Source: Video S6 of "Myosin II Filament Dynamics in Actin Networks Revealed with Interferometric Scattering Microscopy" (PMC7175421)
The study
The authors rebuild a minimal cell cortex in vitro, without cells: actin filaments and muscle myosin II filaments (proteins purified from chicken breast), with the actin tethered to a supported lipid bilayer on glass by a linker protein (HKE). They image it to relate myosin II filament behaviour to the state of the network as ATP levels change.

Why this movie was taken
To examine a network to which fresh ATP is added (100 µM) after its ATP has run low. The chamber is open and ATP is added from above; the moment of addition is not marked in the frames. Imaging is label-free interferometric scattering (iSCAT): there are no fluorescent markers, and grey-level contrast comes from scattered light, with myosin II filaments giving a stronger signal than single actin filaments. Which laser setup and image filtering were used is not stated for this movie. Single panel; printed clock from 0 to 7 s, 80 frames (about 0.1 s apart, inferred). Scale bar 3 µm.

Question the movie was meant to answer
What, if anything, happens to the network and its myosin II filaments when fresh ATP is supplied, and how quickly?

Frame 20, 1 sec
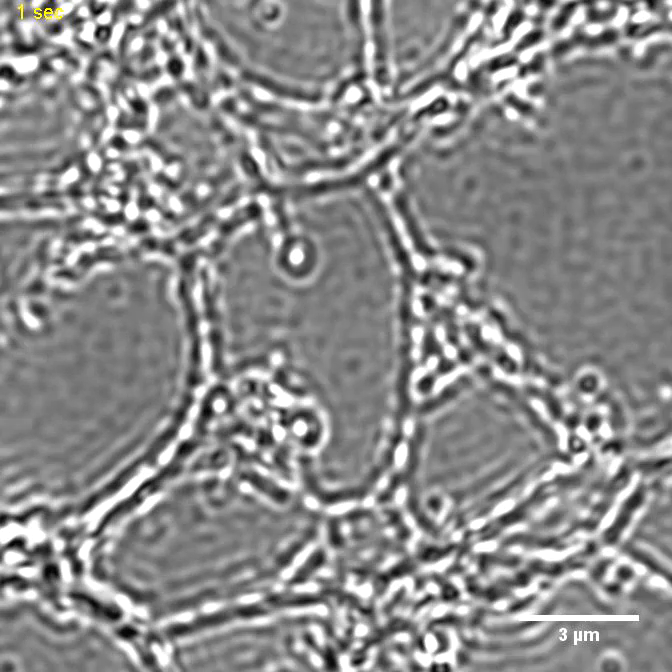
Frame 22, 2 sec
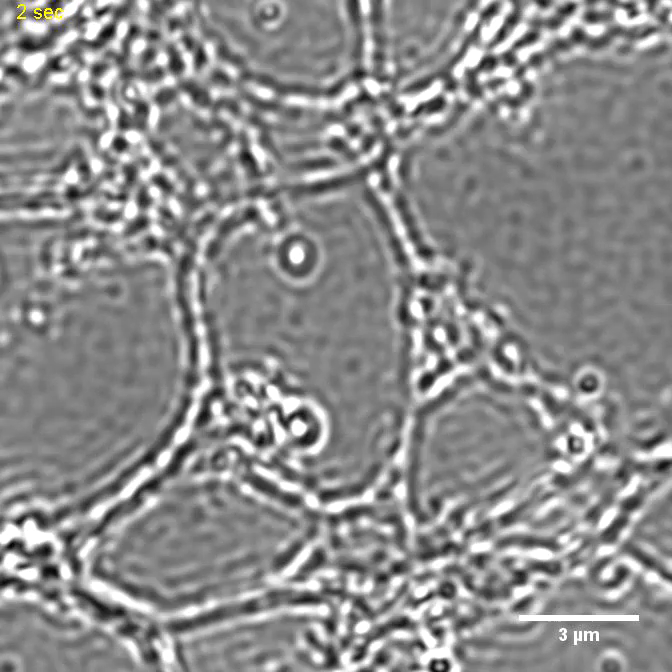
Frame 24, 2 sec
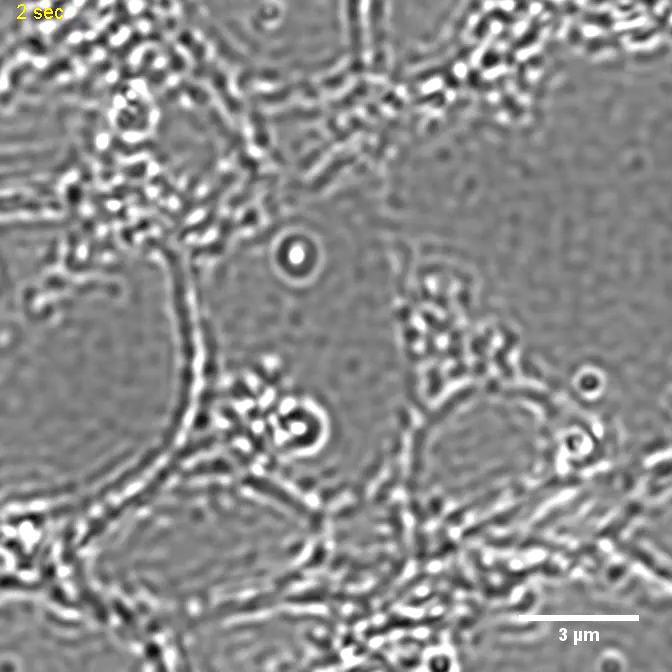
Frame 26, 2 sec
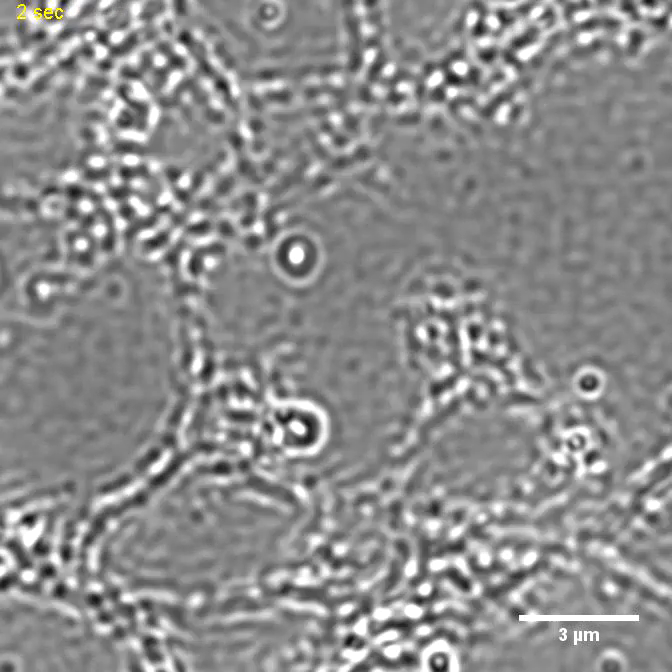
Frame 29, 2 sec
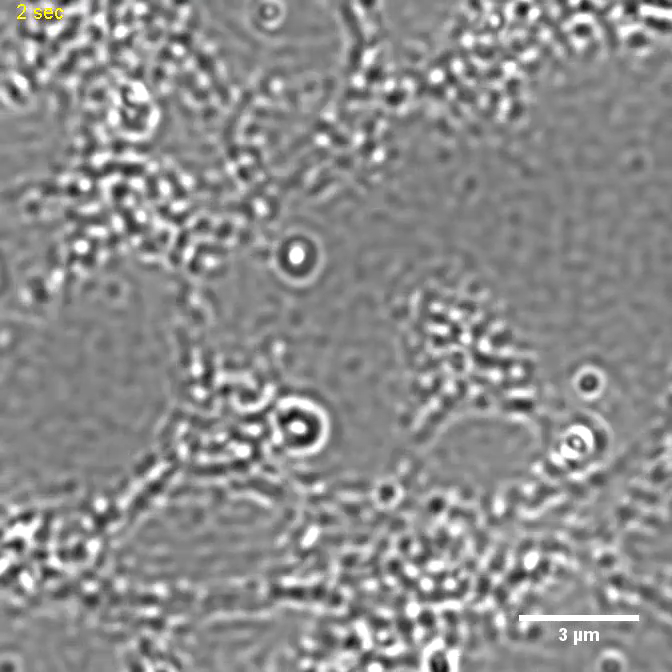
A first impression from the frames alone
The starved network draws inward first, then ruptures within about half a second. Seen: projections withdraw, the short central bundle retracts and slack walls straighten or bend into arcs (frames 16-23), before bundles thin and part (frames 23-26). Established: ATP detaches rigor heads and also allows new strokes. Inference: a brief window may exist in which enough heads still crosslink to transmit force while others already cycle, so fresh ATP first contracts the network and then dissolves it. Simple relaxation by crosslink release would not obviously include tightening, although recoil of prestressed parts could mimic it. ATP probably rises locally during this window, so the network may be sweeping through a contractile optimum.

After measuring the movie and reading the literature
Starved actin-myosin mesh partly tightens before dissolving
In this single movie, most patches of an ATP-starved actin-myosin mesh shrank by a few per cent during the 0.6-0.7 seconds before its struts gave way, but whether motors pulled or stored tension recoiled is untested.

The decisive tests of cause - a stroke inhibitor, a buffer-only addition, graded ATP - do not exist for this experiment, and no second ATP re-addition movie exists. What follows is one movie.

Seen: the starved mesh barely moves for 15 frames, tightens locally in frames 16-22, and its struts fail most sharply in frames 23-25. Between frames 14 and 22, 24 of 36 patches contracted by more than 1% and 6 expanded, against 7 and 2 of 39 in a quiet interval. Of 8 projections chosen by hand, 6 drew in relative to their bases; the central bundle that the first reader singled out did not. Points 0.75-1.5 um apart came closer by 1.9% (-3.3 to -0.8), but beyond 2.5 um the change is compatible with zero, so the network does not shrink as a whole. Reversing time flips the sign, a synthetic 2% shrink is recovered, and fading without motion gives nothing. An isolated particle stays put and motions oppose one another.

The order is less clean than claimed. By frame 22, 6 of 7 struts were shorter, but at frame 20 only 4 of 7 were, and three walls had already thinned by 20-40%. Tightening and loosening overlap.

Untested: why. Restarted motors would explain the shortening of projections without visible outer anchors, the acceleration, and tip speeds comparable to myosin filament speed in the contractile state (0.46 um/s). Stored tension released as rigor bonds loosen would explain the simultaneous contrast loss, the stretched strut, the expanding patches, the absence of long-range contraction, and the stronger contraction of regions that survive longest. These measurements lean slightly to recoil, so I put a motor contribution at about 35-38%. The 'contractile optimum' has no direct evidence, because no frame has a known ATP level.

The source paper calls Video S6 a release of myosin and a reset to remodelling; Figs 1-4, Fig. S2 and Table S1 show nothing of this experiment. The nearest paper opened, PMC3162599, reports maximal collective motion at intermediate ATP in fascin-crosslinked gels at steady state. What remains new is the measured local shortening around the moment of dissolution: a modest, unreported detail that needs a repeat and the controls.

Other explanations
1. Recoil alone: about 52%, evidence above; breaks outside the field cannot be seen and break-directed recoil was not cleanly testable.
2. Filaments leaving the tips, giving false shortening: kymographs show features translating and the crossfade gives +0.07%, so not the main cause; but it may be what the reader saw in the central bundle, whose tracked tip did not shorten relative to its base. <5% overall.
3. Pipetting flow, drift or focus: isolated ring particle within about 1 px; mean displacement (-1.2,-0.5 px) against rms 5.6 px, opposing directions; authors state no perturbing flow. Focus was not measured independently. <5%.
4. Tracking artefact: reversal flips sign, synthetic shrink recovered, null near zero. <2%.
5. Sweep through a contractile optimum: a special form of (a), with no direct evidence here.

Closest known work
Nearest opened: PMC3162599 (passages): actin/fascin/myosin gels are passive without ATP, have maximal collective motion at intermediate ATP (up to 0.1 mM) and lower forces at high ATP. Same: non-monotonic ATP dependence. Differs: steady state, fascin crosslinks, no ATP jump or dissolution. What is left as new is only the measured local shortening before and during dissolution on ATP re-addition.
Source PMC7175421 (passages): same movie, release only. PMC7349012 (passages): simulated clusters contract at high local ATP and expand on depletion; no ATP-induced dissolution in passages read. PMC7616522 (passages): same kind of assay; no such transient in passages read. PMC5344676 (passages): ATP-driven contraction of isolated yeast rings. PMC10097772 (passages): proposes stored elastic rigor contraction in red cells, suppressed by ATP and blebbistatin; favours the recoil rival as an idea. PMC3388086 (passages): crosslinked gels at constant ATP. From memory, untested: caged ATP in rigor muscle gives a force transient before relaxation; a check did not find those papers.

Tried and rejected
Whole-field contraction: rejected; affine divergence near zero to frame 20, then -0.2 and +0.3% per frame, long-range strain compatible with zero. Retraction of the central bundle: not supported by tracking. 'Most struts shorten before rupture': narrowed, 4 of 7 at frame 20 against 6 of 7 at frame 22. Clean contract-then-rupture order: rejected, they overlap. Fade, drift and tracking artefacts: rejected by controls. mmc6 as a repeat: rejected, different process and 12 s frames. Intervals are spatial only, and projections and struts were hand-chosen.

